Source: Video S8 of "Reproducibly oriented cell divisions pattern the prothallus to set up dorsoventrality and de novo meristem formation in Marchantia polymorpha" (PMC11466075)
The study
The authors follow sporelings, the young haploid plants that grow from single-celled spores, by live confocal imaging, 3D reconstruction and mutants. They ask how the early body is built and what the transcription factor MpC3HDZ does in it.

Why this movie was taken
To follow MpC3HDZ protein in a living sporeling over time. The plant carries MpC3HDZ fused to VENUS under its own promoter (proMpC3HDZ:MpC3HDZ-VENUS), with no mutation reported. The line also carries red mScarlet nuclear and plasma membrane markers, but only a yellow channel is shown, taken to be VENUS. Single panel. The sporeling grew on cellophane over agar under white light, interrupted for imaging. The paper gives 16 h of imaging; the file has 16 frames, so about 1 h apart (the usual interval in this study; not printed). Exact age at the start is not stated. Whether each frame is a projection of the z-stack is not stated. Scale bar 20 µm.

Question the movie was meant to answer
Where in the sporeling is MpC3HDZ-VENUS signal seen, and does its distribution or brightness change over time?

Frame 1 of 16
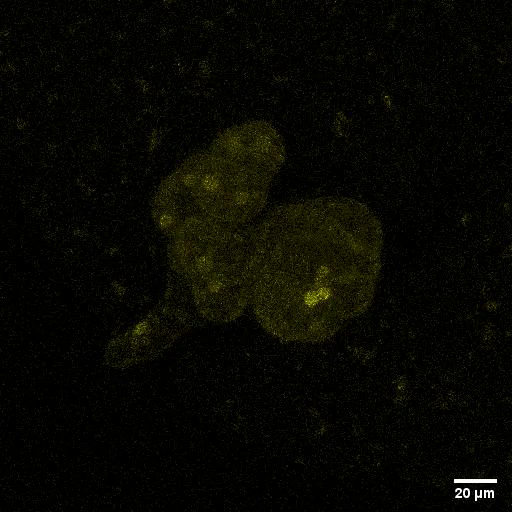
This is a haploid Marchantia sporeling, a small body built by cell divisions from one spore. Its cells must go from a loosely organised cluster to a plant with a growing region and flattened tissue. MpC3HDZ is a class III HD-Zip transcription factor, a DNA-binding protein expected to act in nuclei; in flowering plants, relatives help pattern meristems and the upper side of leaves. Because the fusion is driven by its own promoter, VENUS should report where the protein accumulates, reflecting both synthesis and turnover. The experiment asks whether that accumulation is confined to certain cells, and whether it shifts as the body grows.

At the start, the sporeling is already multicellular and lobed, with a narrow extension that is probably a rhizoid or an elongated cell. MpC3HDZ-VENUS is strongest in two touching spots, each about 5–6 µm across, within the large rounded lobe, with a weaker spot beside them. Their size suits nuclei, so these are probably neighbouring cells with high protein, perhaps recent sisters, although no division is seen. Fainter spots in the other lobes and the extension could be low-level protein or autofluorescence, as could the diffuse haze that outlines the body. Accumulation is therefore uneven already, but one frame cannot show whether it marks a lasting growth region.

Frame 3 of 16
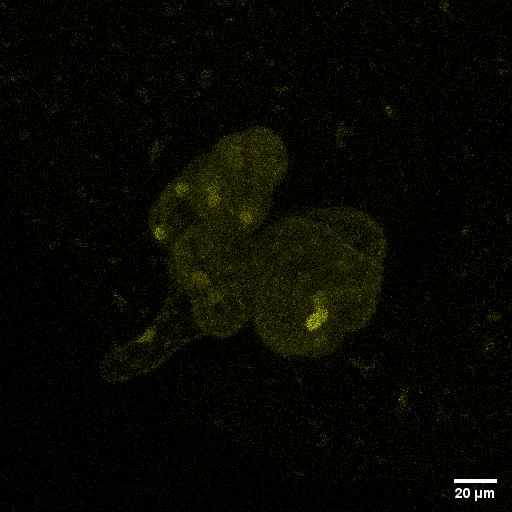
The sporeling keeps MpC3HDZ concentrated in the same small part of the large lobe for about two hours, while a cell in the middle of the upper lobe has probably divided. One nucleus there, about 7–8 µm across, persists through the first hour; in the second it is replaced by two smaller ones, each just under 6 µm, whose centres lie about 5 µm apart. Two sister nuclei just after mitosis would fit, and both would then carry the protein, but no spindle or new wall is visible, and tilting could uncover two overlapping nuclei.

In the large lobe, the bright pair and its weaker neighbour persist. The pair now overlaps almost end to end, most likely because the lobe tilted slightly; that is not evidence of nuclear fusion.

Most other faint spots recur in roughly the same places, which favours nuclei with low MpC3HDZ over random noise, though two broad patches at the upper lobe's end fade, as a change of depth could produce.

The narrow extension lengthens by roughly 5 µm, and its spot becomes tapered and lies farther behind the tip. A stretched nucleus in a tip-growing rhizoid would fit, and the dim interior with a brighter rim probably reflects a vacuole pressing the cytoplasm outward.

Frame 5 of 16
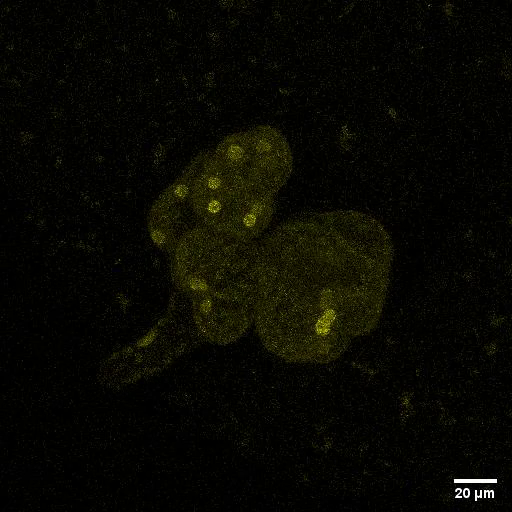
The sporeling now shows MpC3HDZ in nuclei across several lobes, so the protein is not confined to the bright pair. In the upper lobe, faint patches have become round, crisp spots about 6–7 µm across, including two near its end, and a second spot has sharpened in the small lower lobe. This strengthens the nuclear reading over autofluorescence.

The likely sisters in the middle of the upper lobe separate from about 5 to 9 and then 11 µm, most of it in the first hour, and both brighten roughly twofold or more. Steady separation with rising signal is what two daughter nuclei would do as they re-form, so this strengthens the case for a division, although tilting remains possible. At the lobe's base, a second, weaker nucleus appears about 6 µm from the first, possibly another division or a nucleus entering the imaged depth.

The upper-lobe nuclei may be accumulating more protein. The rhizoid-like extension stays nearly as bright as before, so nothing suggests that focus has simply moved away from it, but a tilt of the upper lobe could still explain part of the gain.

The bright pair in the large lobe stays the strongest and again looks like two touching nuclei.

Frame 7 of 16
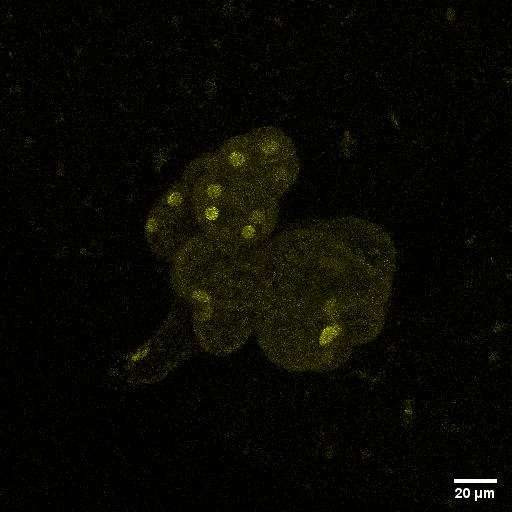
The sporeling still holds MpC3HDZ in several lobes, and neighbouring nuclei now differ more clearly. In the middle of the upper lobe, one nucleus of the likely sister pair brightens until it matches the large-lobe pair, while its partner stays moderate. They remain about 11 µm apart, as expected of nuclei in separate cells, so an unequal gain in protein is plausible, although different depths could also produce it. A faint nucleus-sized spot also emerges on the flank of the lobe's outer end, close to the two nuclei already there, so a third cell may be present at this end.

The probable rhizoid nucleus brightens and shifts several micrometres toward the tip, mostly in the first hour. Nuclear migration accompanies tip growth in root hairs of flowering plants (PMC13596882), but the extension's outline also shortens and broadens, and a growing rhizoid does not shrink, so bending or tilting probably contributes.

The large-lobe pair overlaps again into one oval, and the two lower-lobe spots merge into a curved band. Reorientation is likelier than nuclear fusion, and no new division is evident.

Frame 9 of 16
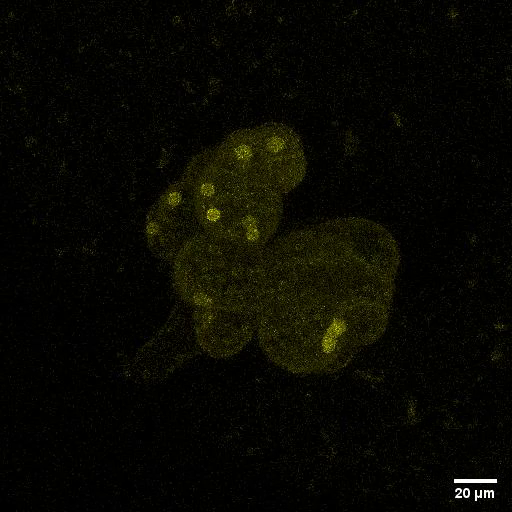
The sporeling's upper lobe is probably enlarging while most of its cells keep MpC3HDZ in the same nuclei. The lobe's end and its two clearest nuclei shift outward by about 3–5 µm, whereas the nuclei in the adjoining side lobe barely move. Turgor-driven cell expansion would fit, but that is fast for two hours, and two other nuclei near the lobe's base draw together until they touch, so some tilting is likely too. The faint nucleus on the outer flank is still present after the first hour but gone after the second; its protein could have dispersed, as happens when the nuclear envelope breaks down in mitosis, or the nucleus could have left the imaged depth.

The middle pair is about 12 µm apart and stays unequal, the brighter nucleus about one and a half times its partner's signal even after dimming slightly.

In the large lobe, the strong oval lengthens into two nuclei end to end, while the weaker neighbour is lost from view, probably by overlap. No completed division is evident.

The rhizoid-like cell loses its nuclear spot within two hours, but its outline fades and shortens too; movement out of the imaged depth is likelier than MpC3HDZ breakdown alone.

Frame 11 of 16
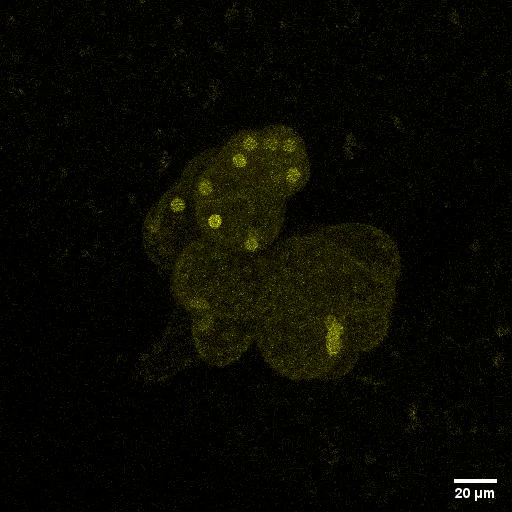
The upper lobe is probably adding cells at its outer end, and MpC3HDZ is present in the likely daughter nuclei. Within the first hour, one nucleus there, about 7.5 µm across, is replaced by two smaller ones about 7 µm apart, on either side of its former position; in the second hour they round up and reach about 9 µm. That fits sister nuclei after mitosis far better than tilting, although mitosis itself falls between frames and no new wall can be identified. The neighbouring nucleus also gives way to an unequal pair, a probable second division. On the flank, where a faint nucleus had vanished, a bright nucleus appears with a faint companion about 9 µm away. This could be a third division in the same hour, but the companion soon blurs, so return from another depth is also possible.

The middle pair separates steadily from about 12 to 16 µm, as cell expansion would produce, and the brighter nucleus gains to nearly twice its partner's signal. The large lobe's group remains strong, with its weaker neighbour visible again, supporting overlap rather than protein loss.

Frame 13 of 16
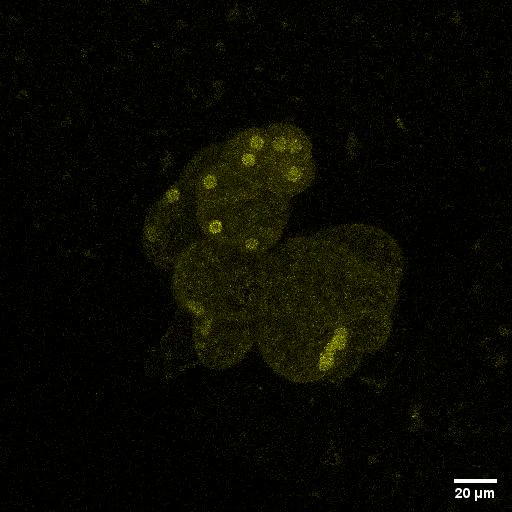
The upper-lobe cells are probably repositioning their nuclei while keeping MpC3HDZ, with no further division evident. The middle pair separates steadily from about 16 to 21 µm, moving in opposite directions although the nucleus at the lobe's base stays put. A faint line crosses the lobe between them, possibly the boundary between the two cells. A side-lobe nucleus also shifts about 5 µm toward its margin. The lobes' outlines change less, so nuclear movement within the cells, perhaps as vacuoles enlarge, probably contributes alongside expansion, and tilting remains possible.

Protein levels shift too: the brighter middle nucleus dims until it is only about a quarter stronger than its partner, so their inequality is not fixed, and the lobe-base nucleus loses about a third of its signal. Loss of protein or a change of depth could explain either.

The likely sister nuclei at the outer end remain distinct, one pair still about 9 µm apart and the neighbouring pair closer and more even, which supports separate daughters that both retain the protein. The brighter middle nucleus shows its dim centre most clearly now, as expected if MpC3HDZ is in nucleoplasm but excluded from the nucleolus, which strengthens nuclear localisation.

The large lobe's strong group swings and stretches into a chain, probably overlapping nuclei changing orientation.

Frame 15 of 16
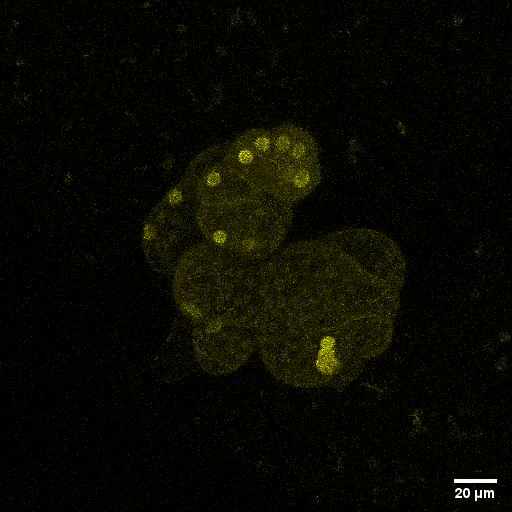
The upper-lobe cells are probably still moving their nuclei apart as they expand, while MpC3HDZ stays in most of the same nuclei. The middle pair widens from about 21 to 27 µm, faster in the first hour, mainly because the brighter nucleus moves about 5 µm toward the lobe's base. The faint line between the two persists, and a second faint line separates the middle from the lobe's outer end; cell boundaries would fit both. The lobe's outer end and several nuclei there also shift a few micrometres outward, so expansion remains a likely contributor alongside nuclear movement and tilting.

The likely daughters stay distinct. In the clearer pair, the inner nucleus was already the stronger and gains about a quarter, somewhat more than its sister, perhaps by accumulating more protein. The nucleus at the lobe's base fades, mostly in the first hour, while its neighbour stays bright; local protein loss or movement in depth could explain that.

The large lobe's strong group turns upright and widens at one end, probably as its weaker member overlaps the others. No new division is evident.

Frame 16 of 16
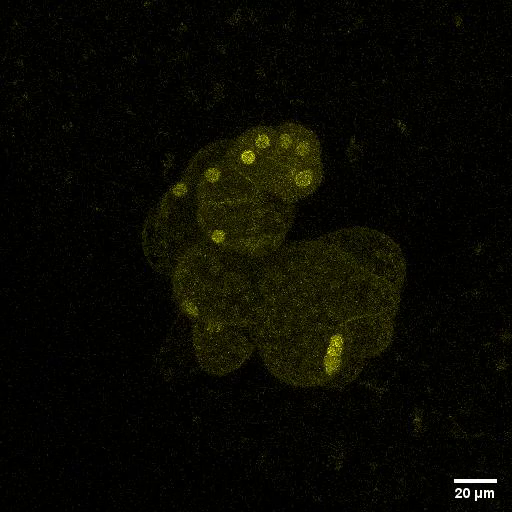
The sporeling ends with MpC3HDZ in nuclei of several lobes, though not every nucleus keeps its signal. The lobe-base nucleus fades to a diffuse patch while its neighbour stays bright, continuing its earlier decline; the outer of the two side-lobe nuclei also disappears. Local protein loss is possible, but so is movement out of the imaged depth, especially as the remaining side-lobe nucleus shifts about 4 µm.

The middle pair separates more slowly, from about 27 to 29 µm, and the line between them sharpens, strengthening the case for a cell boundary. The likely daughters remain distinct, and the brighter one extends its lead, so that inequality may reflect real protein levels. The flank nucleus is now about 8 µm across with a slightly dim centre, wider than the daughters at about 6–7 µm; it may be growing before division, or overlapping its fainter neighbour.

The large lobe's strong group tilts and narrows without a new division. Across the movie it stays among the brightest nuclei, but single upper-lobe nuclei come to match it and at times exceed it, as detectable signal becomes more widespread there, partly through probable divisions. VENUS alone cannot show what MpC3HDZ does there.

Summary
MpC3HDZ is a transcription factor, so the fusion should report which nuclei hold the protein, as the balance of synthesis and turnover. At the start, the multicellular sporeling shows strong signal mainly in one compact group in the large lobe, with faint spots elsewhere. Between about 1 and 4 h, a middle nucleus of the upper lobe is replaced by two that move apart to 11 µm, a probable division, while round 6–7 µm spots become distinct across that lobe. The rhizoid-like extension loses its spot by about 8 h, but its outline fades and shortens too, so depth may explain the loss.

Between about 8 and 9 h, two nuclei at the upper lobe's outer end are each replaced by a pair, and a third, on the flank, vanishes and returns with a faint companion. The first two are probable divisions whose daughters all retain signal; the third is less certain, and mitosis itself was not seen. The middle sisters keep moving apart, from 12 µm at 8 h to 29 µm at 15 h, probably through cell expansion and nuclear movement. The large-lobe group stays strong throughout, while a nucleus at the upper lobe's base fades late.

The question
The movie answers partly. MpC3HDZ-VENUS appears in discrete, nucleus-sized spots in several lobes. The large-lobe group is clearly strongest at first (frames 1–3), but single upper-lobe nuclei match or exceed it from frame 6 onward in several frames. The nuclear reading rests on size, shape, dim centres and replacement of one spot by two, since the nuclear marker is not shown. Distribution does change: upper-lobe nuclei become distinct by frame 5, and more are visible by frames 10–11, partly through probable divisions. The protein is therefore neither in one cell nor evenly distributed, and no progressive restriction to one region is seen.

Brightness changes are less secure. Some nuclei brighten while others fade (frames 13–16), which argues against uniform bleaching, but focus, tilt and overlap could mimic gain or loss.

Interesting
First, the probable outer sisters differ in brightness from frame 11 on, the inner one ending about one and a half times as strong. This could reflect unequal protein accumulation linked to fate or cell-cycle stage. Yet the middle sisters, almost twofold different at 10 h, become more even later, so such differences may be temporary. Confidence is low. Normalising VENUS to the mScarlet nuclear marker in full z-stacks, while tracking lineages, would test it.

Second, the middle sisters separate to 29 µm with a faint line between them, yet the later outer pair is only about 10 µm apart after six hours. The lobe may combine dividing cells at its end with expanding cells behind, as an early growth zone would. The diffuse signal also rises by roughly half at the outer end while staying nearly flat in the large lobe, perhaps denser cytoplasm, autofluorescence or depth. Confidence is moderate for separation, low for zonation. Membrane segmentation and S-phase labelling (EdU) would test it.

Third, the large-lobe group remains compact for 15 h inside a lobe about 60–70 µm across, made of a few large cells with faint walls between them. In the study's marker-labelled sporelings, swollen older cells near the rhizoid likewise keep their nuclei clustered beside a shared wall for long periods, while new cells form at the far end. The group is therefore more likely nuclei of enlarged, slowly dividing cells overlapping in depth than a growth region, and its strong signal may partly be that overlap. Confidence is moderate. 3D nuclear and membrane imaging would decide.

